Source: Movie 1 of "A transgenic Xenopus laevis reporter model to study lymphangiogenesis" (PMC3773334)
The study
The authors made Tg(Flk1:eGFP) Xenopus laevis tadpoles, with GFP driven by the Flk1 (VEGFR-2) promoter in both blood and lymph vessels, and use them to follow vessel development in live animals, including in the tail fin.

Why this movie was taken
It is part of the basic description of vessels at the edge of the ventral fin, in an anaesthetised, agarose-embedded reporter tadpole; no inhibitor or knockdown is mentioned. Green is GFP in blood and lymphatic endothelial cells. Red is TRITC-dextran, injected at the heart at least a day earlier and taken up by lymphatic endothelial cells, often as dots; overlap with GFP looks yellow-orange. The ventral caudal lymph vessel (VCLV) runs along the posterior cardinal vein, on its ventral side. Single panel, confocal stacks; the authors added a white arrow to mark the area of interest. The methods give 5 min intervals over 2 hours for time-lapses, but this file has only about 10 frames and no clock, so its exact timing is unsure. The tadpole stage and scale are not given.

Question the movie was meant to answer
How do the lymphatic endothelial cells bordering the ventral fin look and behave over time?

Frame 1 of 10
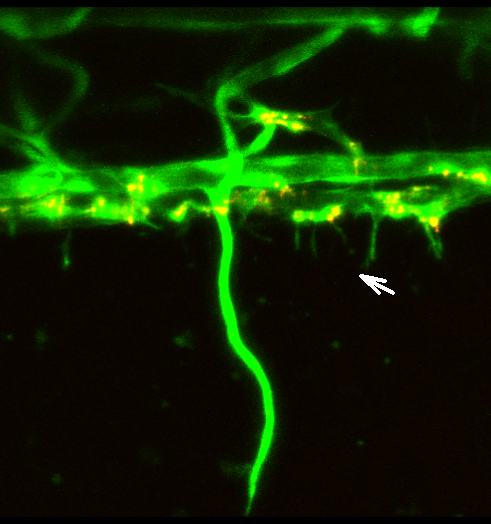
Two vessel systems share the edge of this tadpole's ventral fin, and both express the Flk1 reporter, so dextran is what separates them. The posterior cardinal vein is the broad GFP-positive tube along the trunk, joined from the dorsal side by connecting vessels. A long, smooth vessel crosses into the fin and tapers distally; it carries almost no dextran along its length, so it is probably a blood vessel. Along the vein's ventral side, the VCLV's endothelial cells hold dextran in bright dots, consistent with tracer taken up and stored in endosomes or lysosomes. Lymphatic vessels normally drain fluid and macromolecules from tissue back to the veins. In other work, lymphatic growth depends largely on VEGF-C acting through VEGFR-3, with VEGFR-2 contributing.

The lymphatic endothelium already looks exploratory. Several dextran-loaded cells extend thin processes into the avascular fin, some fine like filopodia and others thicker, including those near the arrow. Dorsal to the vein, another dextran-bearing cell or small group sends out slender branches, possibly lymphatic cells heading dorsally. One frame cannot show whether these processes are growing, retracting or stable. The time-lapse will test whether they probe transiently or lead new sprouts into the fin.

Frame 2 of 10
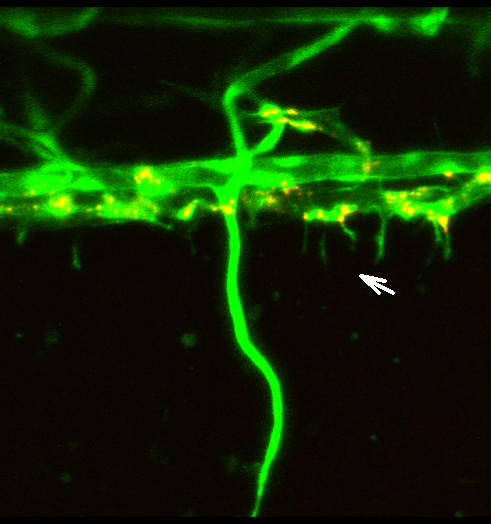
Single processes of the lymphatic endothelium are being remodelled independently while the cell bodies hold their places along the vein. Near the arrow, the small dextran-loaded cell or group has strengthened one process: a faint filament is now a thicker, kinked, GFP-rich projection of similar length, with dextran dots at its base. Cytoplasm has probably moved into it, as when an actin-based filopodium is stabilised and widened. Its immediate neighbour on the fin-vessel side has lengthened and brightened toward its tip, while the next filament along has dimmed to roughly half. The thicker process on the other side has lost some of its faint tip. Toward the far end of the VCLV, a process now resolves into two slender branches. Thin processes can slip out of the imaged depth, so the dimmer one need not be retracting.

This mixed behaviour fits local probing better than coordinated advance; no cell body has entered the fin. The long fin vessel keeps its calibre and course, shifting only with the whole tissue, which supports its being an established vessel.

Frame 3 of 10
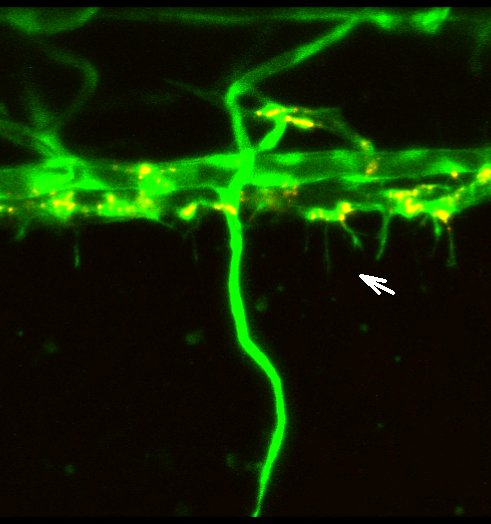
The lymphatic endothelium keeps probing the fin, and the strengthened process near the arrow is now extending. Its kink has largely straightened, its tip lies farther from the cell and has broadened into a small fork, and a fine side filament has appeared. Continued actin assembly and cytoplasmic flow into the process would explain this. The neighbouring process has become longer and thinner, now traceable back to the cell body, so its length probably came partly from drawing out existing material. The thick process on the other side has lost its fine tip and is slightly shorter. At the far end of the VCLV, one branch has lengthened while its partner stays short.

The small cell group near the arrow is now more clearly joined to the base of the thick process by a GFP-positive strand, suggesting contact along the vessel, though a shift in imaged depth could also reveal it. Dextran stays mostly in the cell bodies, which hold their places, so protrusion is still running ahead of any migration.

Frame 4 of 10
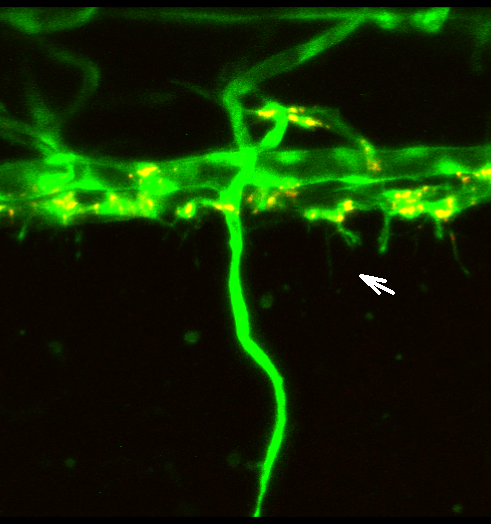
The leading process near the arrow has stopped lengthening and is now branching at its tip. Its small fork has opened into several short, splayed fingers while the overall reach is the same or slightly less. A tip that splits like this is probably running several competing actin-based protrusions before one is favoured. The thick process beside it is again a little shorter, with a rounder, brighter end, as if cytoplasm has gathered there during retraction. The short filament on the other side of the same cell group has nearly gone, and its long thin neighbour keeps its length but is fainter.

At the far end of the VCLV, the longer branch has reached farther into the fin and bent, with dextran dots along its upper part, so endosomes or lysosomes probably enter some processes. A fainter dot also sits in the base of the process near the arrow. Across the fin vessel, a lone filament that had held its length and its bright tip has faded and broken up along its course, probably by collapsing. The strand toward the thick process is dimmer but still continuous, so contact between the cells remains possible. Cell bodies still hold their places.

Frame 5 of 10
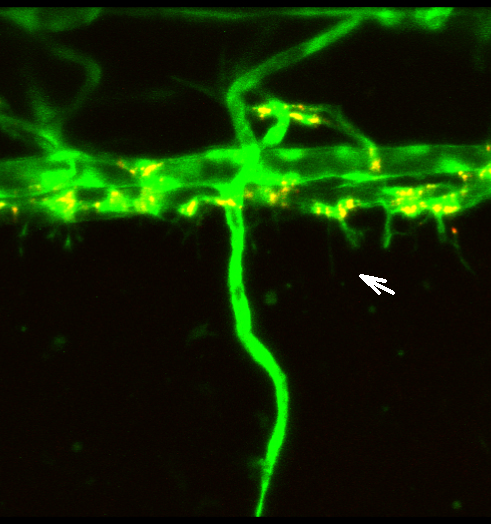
The lymphatic process near the arrow is reorganising its tip rather than committing to a direction. Its distinct fingers have blurred into a fainter, broader fan at about the same reach, as if no single protrusion has won, though a slight change in depth could also soften them. The thick process beside it has nearly stopped shortening. Its swollen end has slimmed and a fine side filament now stands out, so retraction may be giving way to renewed probing.

The strand joining this process to the small cell group is brighter again, keeping contact between them possible. Inside the small cell group, dextran dots have rearranged, probably reflecting endosome or lysosome movement. In the long branch at the far end of the VCLV, dextran is now concentrated in one bright dot near the base.

Across the fin vessel, the lone fading filament has gone and a cluster of short, splayed ones has appeared close by, so a lost probe is quickly followed by new ones. No cell body has left the VCLV. The fin vessel itself has become about a fifth wider than at the start while its core has darkened in places. A lumen opening or filling would do both, although a change in imaged depth is another possibility.

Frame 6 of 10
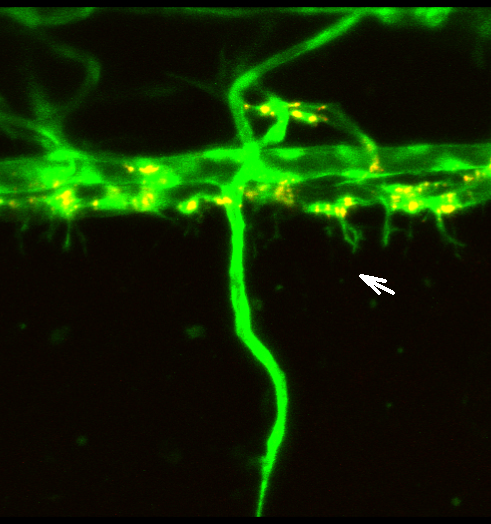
The lymphatic endothelium is withdrawing its longest probes while others keep advancing. The long thin filament beside the arrow-marked process has disappeared except for a short, bright stub at its cell, most simply by retraction. At the far end of the VCLV, the long branch no longer reaches as deep and is faint and patchy, and its bright dextran dot is gone. Its shorter partner has extended and bent across it, so the two together look forked.

The process near the arrow again has distinct, thin branches, now curving around a gap, so the earlier fan was probably partly defocus. One of its tips reaches slightly farther than before, so this process has begun to grow again as its neighbour is lost. The thick process has slimmed further at about the same length. Beyond the fin vessel, the new filaments have become clearer and somewhat longer.

Dorsal to the vein, a dextran dot now sits in a thin process pointing toward the connecting vessel, probably an endosome or lysosome carried outward. Lymphatic cell bodies remain along the vein.

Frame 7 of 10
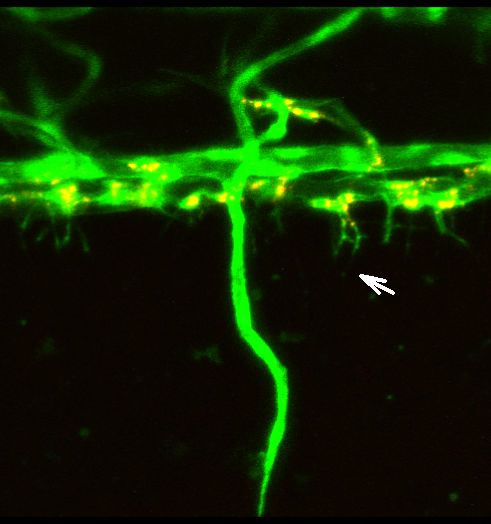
The lymphatic process near the arrow is growing again and carrying organelles as it does. A new tip has extended on the side toward the fin vessel, near where the lost filament stood, and already reaches as far as the original one; both lie deeper in the fin than before. The process now has two limbs joined by a short bridge. Actin-based extension from the side of the earlier loop would explain the new limb. Several bright dextran dots sit in the upper part of the process, so endosomes or lysosomes have probably moved in, perhaps along microtubules. This suggests that it is wide enough to transport them, but not that it is permanent.

The neighbouring thick process keeps nearly the same length. At the far end of the VCLV, the long branch has almost vanished, leaving its bent partner as a single filament. Beyond the fin vessel, several splayed filaments are clearer and longer, partly perhaps from a change in depth.

In the dorsal cell group, dextran now forms a row of dots toward the connecting vessel, while the outermost dots on the opposite side have gone, suggesting internal redistribution. The VCLV cell bodies still hold their places, so growth of the process has not become migration of the cell.

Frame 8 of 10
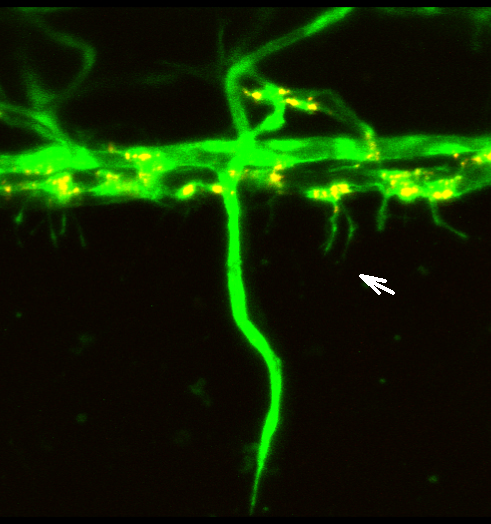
The lymphatic process near the arrow has resolved into two separate limbs and is reaching farther into the fin. The bridge between the limbs has gone, and allowing for the shift of the whole tissue, both tips lie farther from the cell body. The bridge probably retracted or broke while actin-driven growth continued at the tips.

Most of the dextran dots that had entered this process are no longer in it; only one or two remain near its base. Endosomes or lysosomes probably travel both ways, and the limbs went on lengthening without holding them.

The neighbouring thick process keeps about the same length, while the bent filament at the far end of the VCLV has lengthened slightly. Beyond the fin vessel, one filament now carries a brighter GFP bead, perhaps cytoplasm gathered along it. In the dorsal group, dextran near the connecting vessel has condensed into fewer, larger spots, consistent with clustering or fusion. Where this group's long arm crosses the vein, dextran now also lies just beyond the vein's ventral border, facing the VCLV. The arm may therefore link the two lymphatic territories, though the projection could simply overlay them. Cell bodies still stay along the vein.

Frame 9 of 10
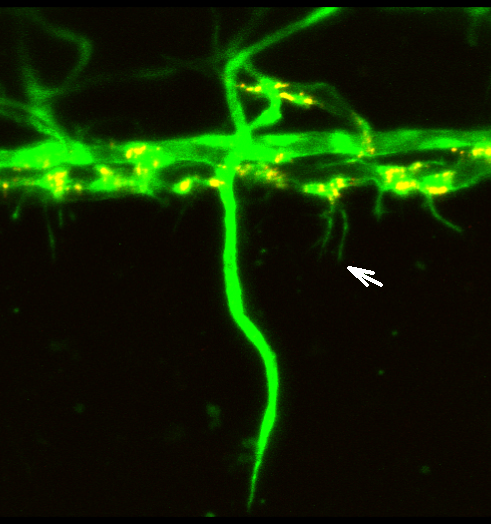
The lymphatic endothelium is putting its reach into a few processes while drawing others back. Near the arrow, both limbs again reach farther into the fin. The original limb has straightened and its once-faint end is now distinct almost to the tip, so cytoplasm has probably filled what began as a thin actin-based extension. The newer limb, nearer the fin vessel, has gained at least as much length but is thinner, with a splayed tip and fine side filaments, so neither limb has clearly won. The pair now resembles the spiky, filopodia-bearing ends of growing lymphatic sprouts in mouse skin (PMC9054879). The thick neighbouring process has shortened after several steady frames and ends in a small spiky foot, suggesting retraction with renewed probing at its end.

Beyond the fin vessel, one filament has lengthened while another is reduced to a stub, and the beaded one now ends at its bead, though depth could contribute.

Dim dextran dots now lie on the strand toward the thick process, suggesting that this strand can carry endosomes or lysosomes. In the dorsal group, the large spots nearest the connecting vessel are again smaller and drawn out, which favours transient clustering over fusion. Cell bodies still hold their places.

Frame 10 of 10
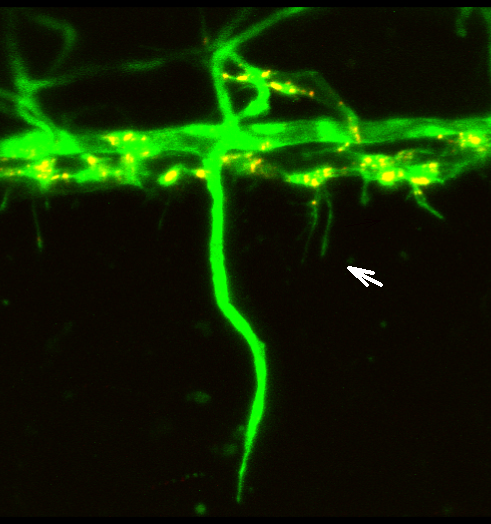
The lymphatic process near the arrow ends the movie still growing. Allowing for tissue shift, both limbs reach farther into the fin, the thinner, newer limb gaining most. Its splayed tip now leads with one filament, as if one protrusion has been favoured, while fine side filaments persist along it. A dextran dot sits in its upper part, so an endosome or lysosome has probably re-entered.

Organelle entry is not limited to growing processes. At the far end of the VCLV, dextran dots now occupy the broadened base of a slightly shorter filament, and beyond the fin vessel a faint dot lies near the tip of one that kept its length. The thick process has shortened again and lost its spiky foot, so its renewed probing did not last.

In the dorsal group, dextran again extends away from the connecting vessel, arguing against steady transport toward it. The short vessel this group sits on has gained a distinct bulge near the vein, built up gradually over the last few frames, perhaps a local widening.

Overall, most probes come and go, but the arrow-marked process has reached about three times its starting length, as an early sprout would. Its cell body has not left the vein's border, and no new vessel has formed.

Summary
The lymphatic endothelium along the posterior cardinal vein repeatedly tests the ventral fin with thin, probably actin-based processes, and one of these grows on into what is probably an early sprout while its cell body stays at the vein. Timing is given by frame. If the 5 min interval in the methods applies, the movie covers about 45 min, but this is unconfirmed.

In frames 1 to 3, a faint filament near the arrow thickened, filled with GFP-bearing cytoplasm and lengthened. In frames 4 to 5, its tip split and rearranged with little gain. From frame 6 it grew in every frame: a second limb appeared in frame 7, the two separated in frame 8, and by frame 10 the process was about three times its starting length. Meanwhile a long neighbouring filament was lost by frame 6, and the thick process on the other side shortened to roughly half its length.

Dextran dots, probably endosomes or lysosomes, moved into and out of some processes. The long fin vessel, nearly free of dextran, kept its course, as expected of an established blood vessel. It widened by about a fifth around frame 5 as its core darkened, perhaps as its lumen filled. In other work, elongated lymphatic sprouts carry many filopodia (PMC9054879), and VEGF-C helps to drive migration of lymphatic cells (PMC9042226); no guidance signal was tested here.

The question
The lymphatic endothelial cells bordering the fin are GFP-positive, dextran-loaded cells with fine, branched processes directed into the avascular fin. They are restless at their edges and stationary in their bodies: processes extend, fork, retract and exchange dextran dots independently of one another. The movie answers this clearly for appearance (frames 1 and 10) and for protrusion (frames 1 to 3 for extension, 4 to 6 for branching and loss, 6 to 10 for sustained growth). The authors' legend calls this the outgrowth of a lymphatic sprout with filopodia. The sustained lengthening and the side filaments of frames 9 and 10 fit that, but no cell body or lumen was seen to enter the process. In zebrafish lacking Grb2b, some veins form filopodia or larger sprouts without making a vessel (PMC8205915), so longer imaging would be needed to know its fate. Uncertain timing prevents measured speeds, and changes in depth may explain some faint processes.

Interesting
Adjacent lymphatic processes had opposite fates: the arrow-marked one grew while the thick one shrank. They may compete for membrane, cytoplasm or guidance signals, perhaps through Notch, which can inhibit or promote lymphatic growth in mouse skin (PMC9054879). I am sure of the opposite changes but not of competition. Ablating one process with a laser, or inhibiting Notch, would test it.

Dextran dots lay in the base of the arrow-marked process in frame 4, entered in greater number in frame 7, had mostly left by frame 8, and one was in its upper part in frame 10. This suggests two-way organelle transport, which might supply or recycle membrane and receptors. I am moderately sure, since dots could change depth. Faster imaging with a lysosome marker and microtubule depolymerisation would test it.

A dextran-loaded group dorsal to the vein stayed beside the connecting vessel and kept a long arm toward the vein throughout. From frame 8, dextran also lay just beyond the vein's ventral border beside that arm, so it may link with the VCLV. Blood vessels might guide lymphatic cells there, as arterial intersegmental vessels and their mural cells do in the zebrafish trunk (PMC9042226). The proximity is clear in this projection; the link and the guidance are speculative. Three-dimensional reconstruction, longer imaging and ablation of the connecting vessel would test them.

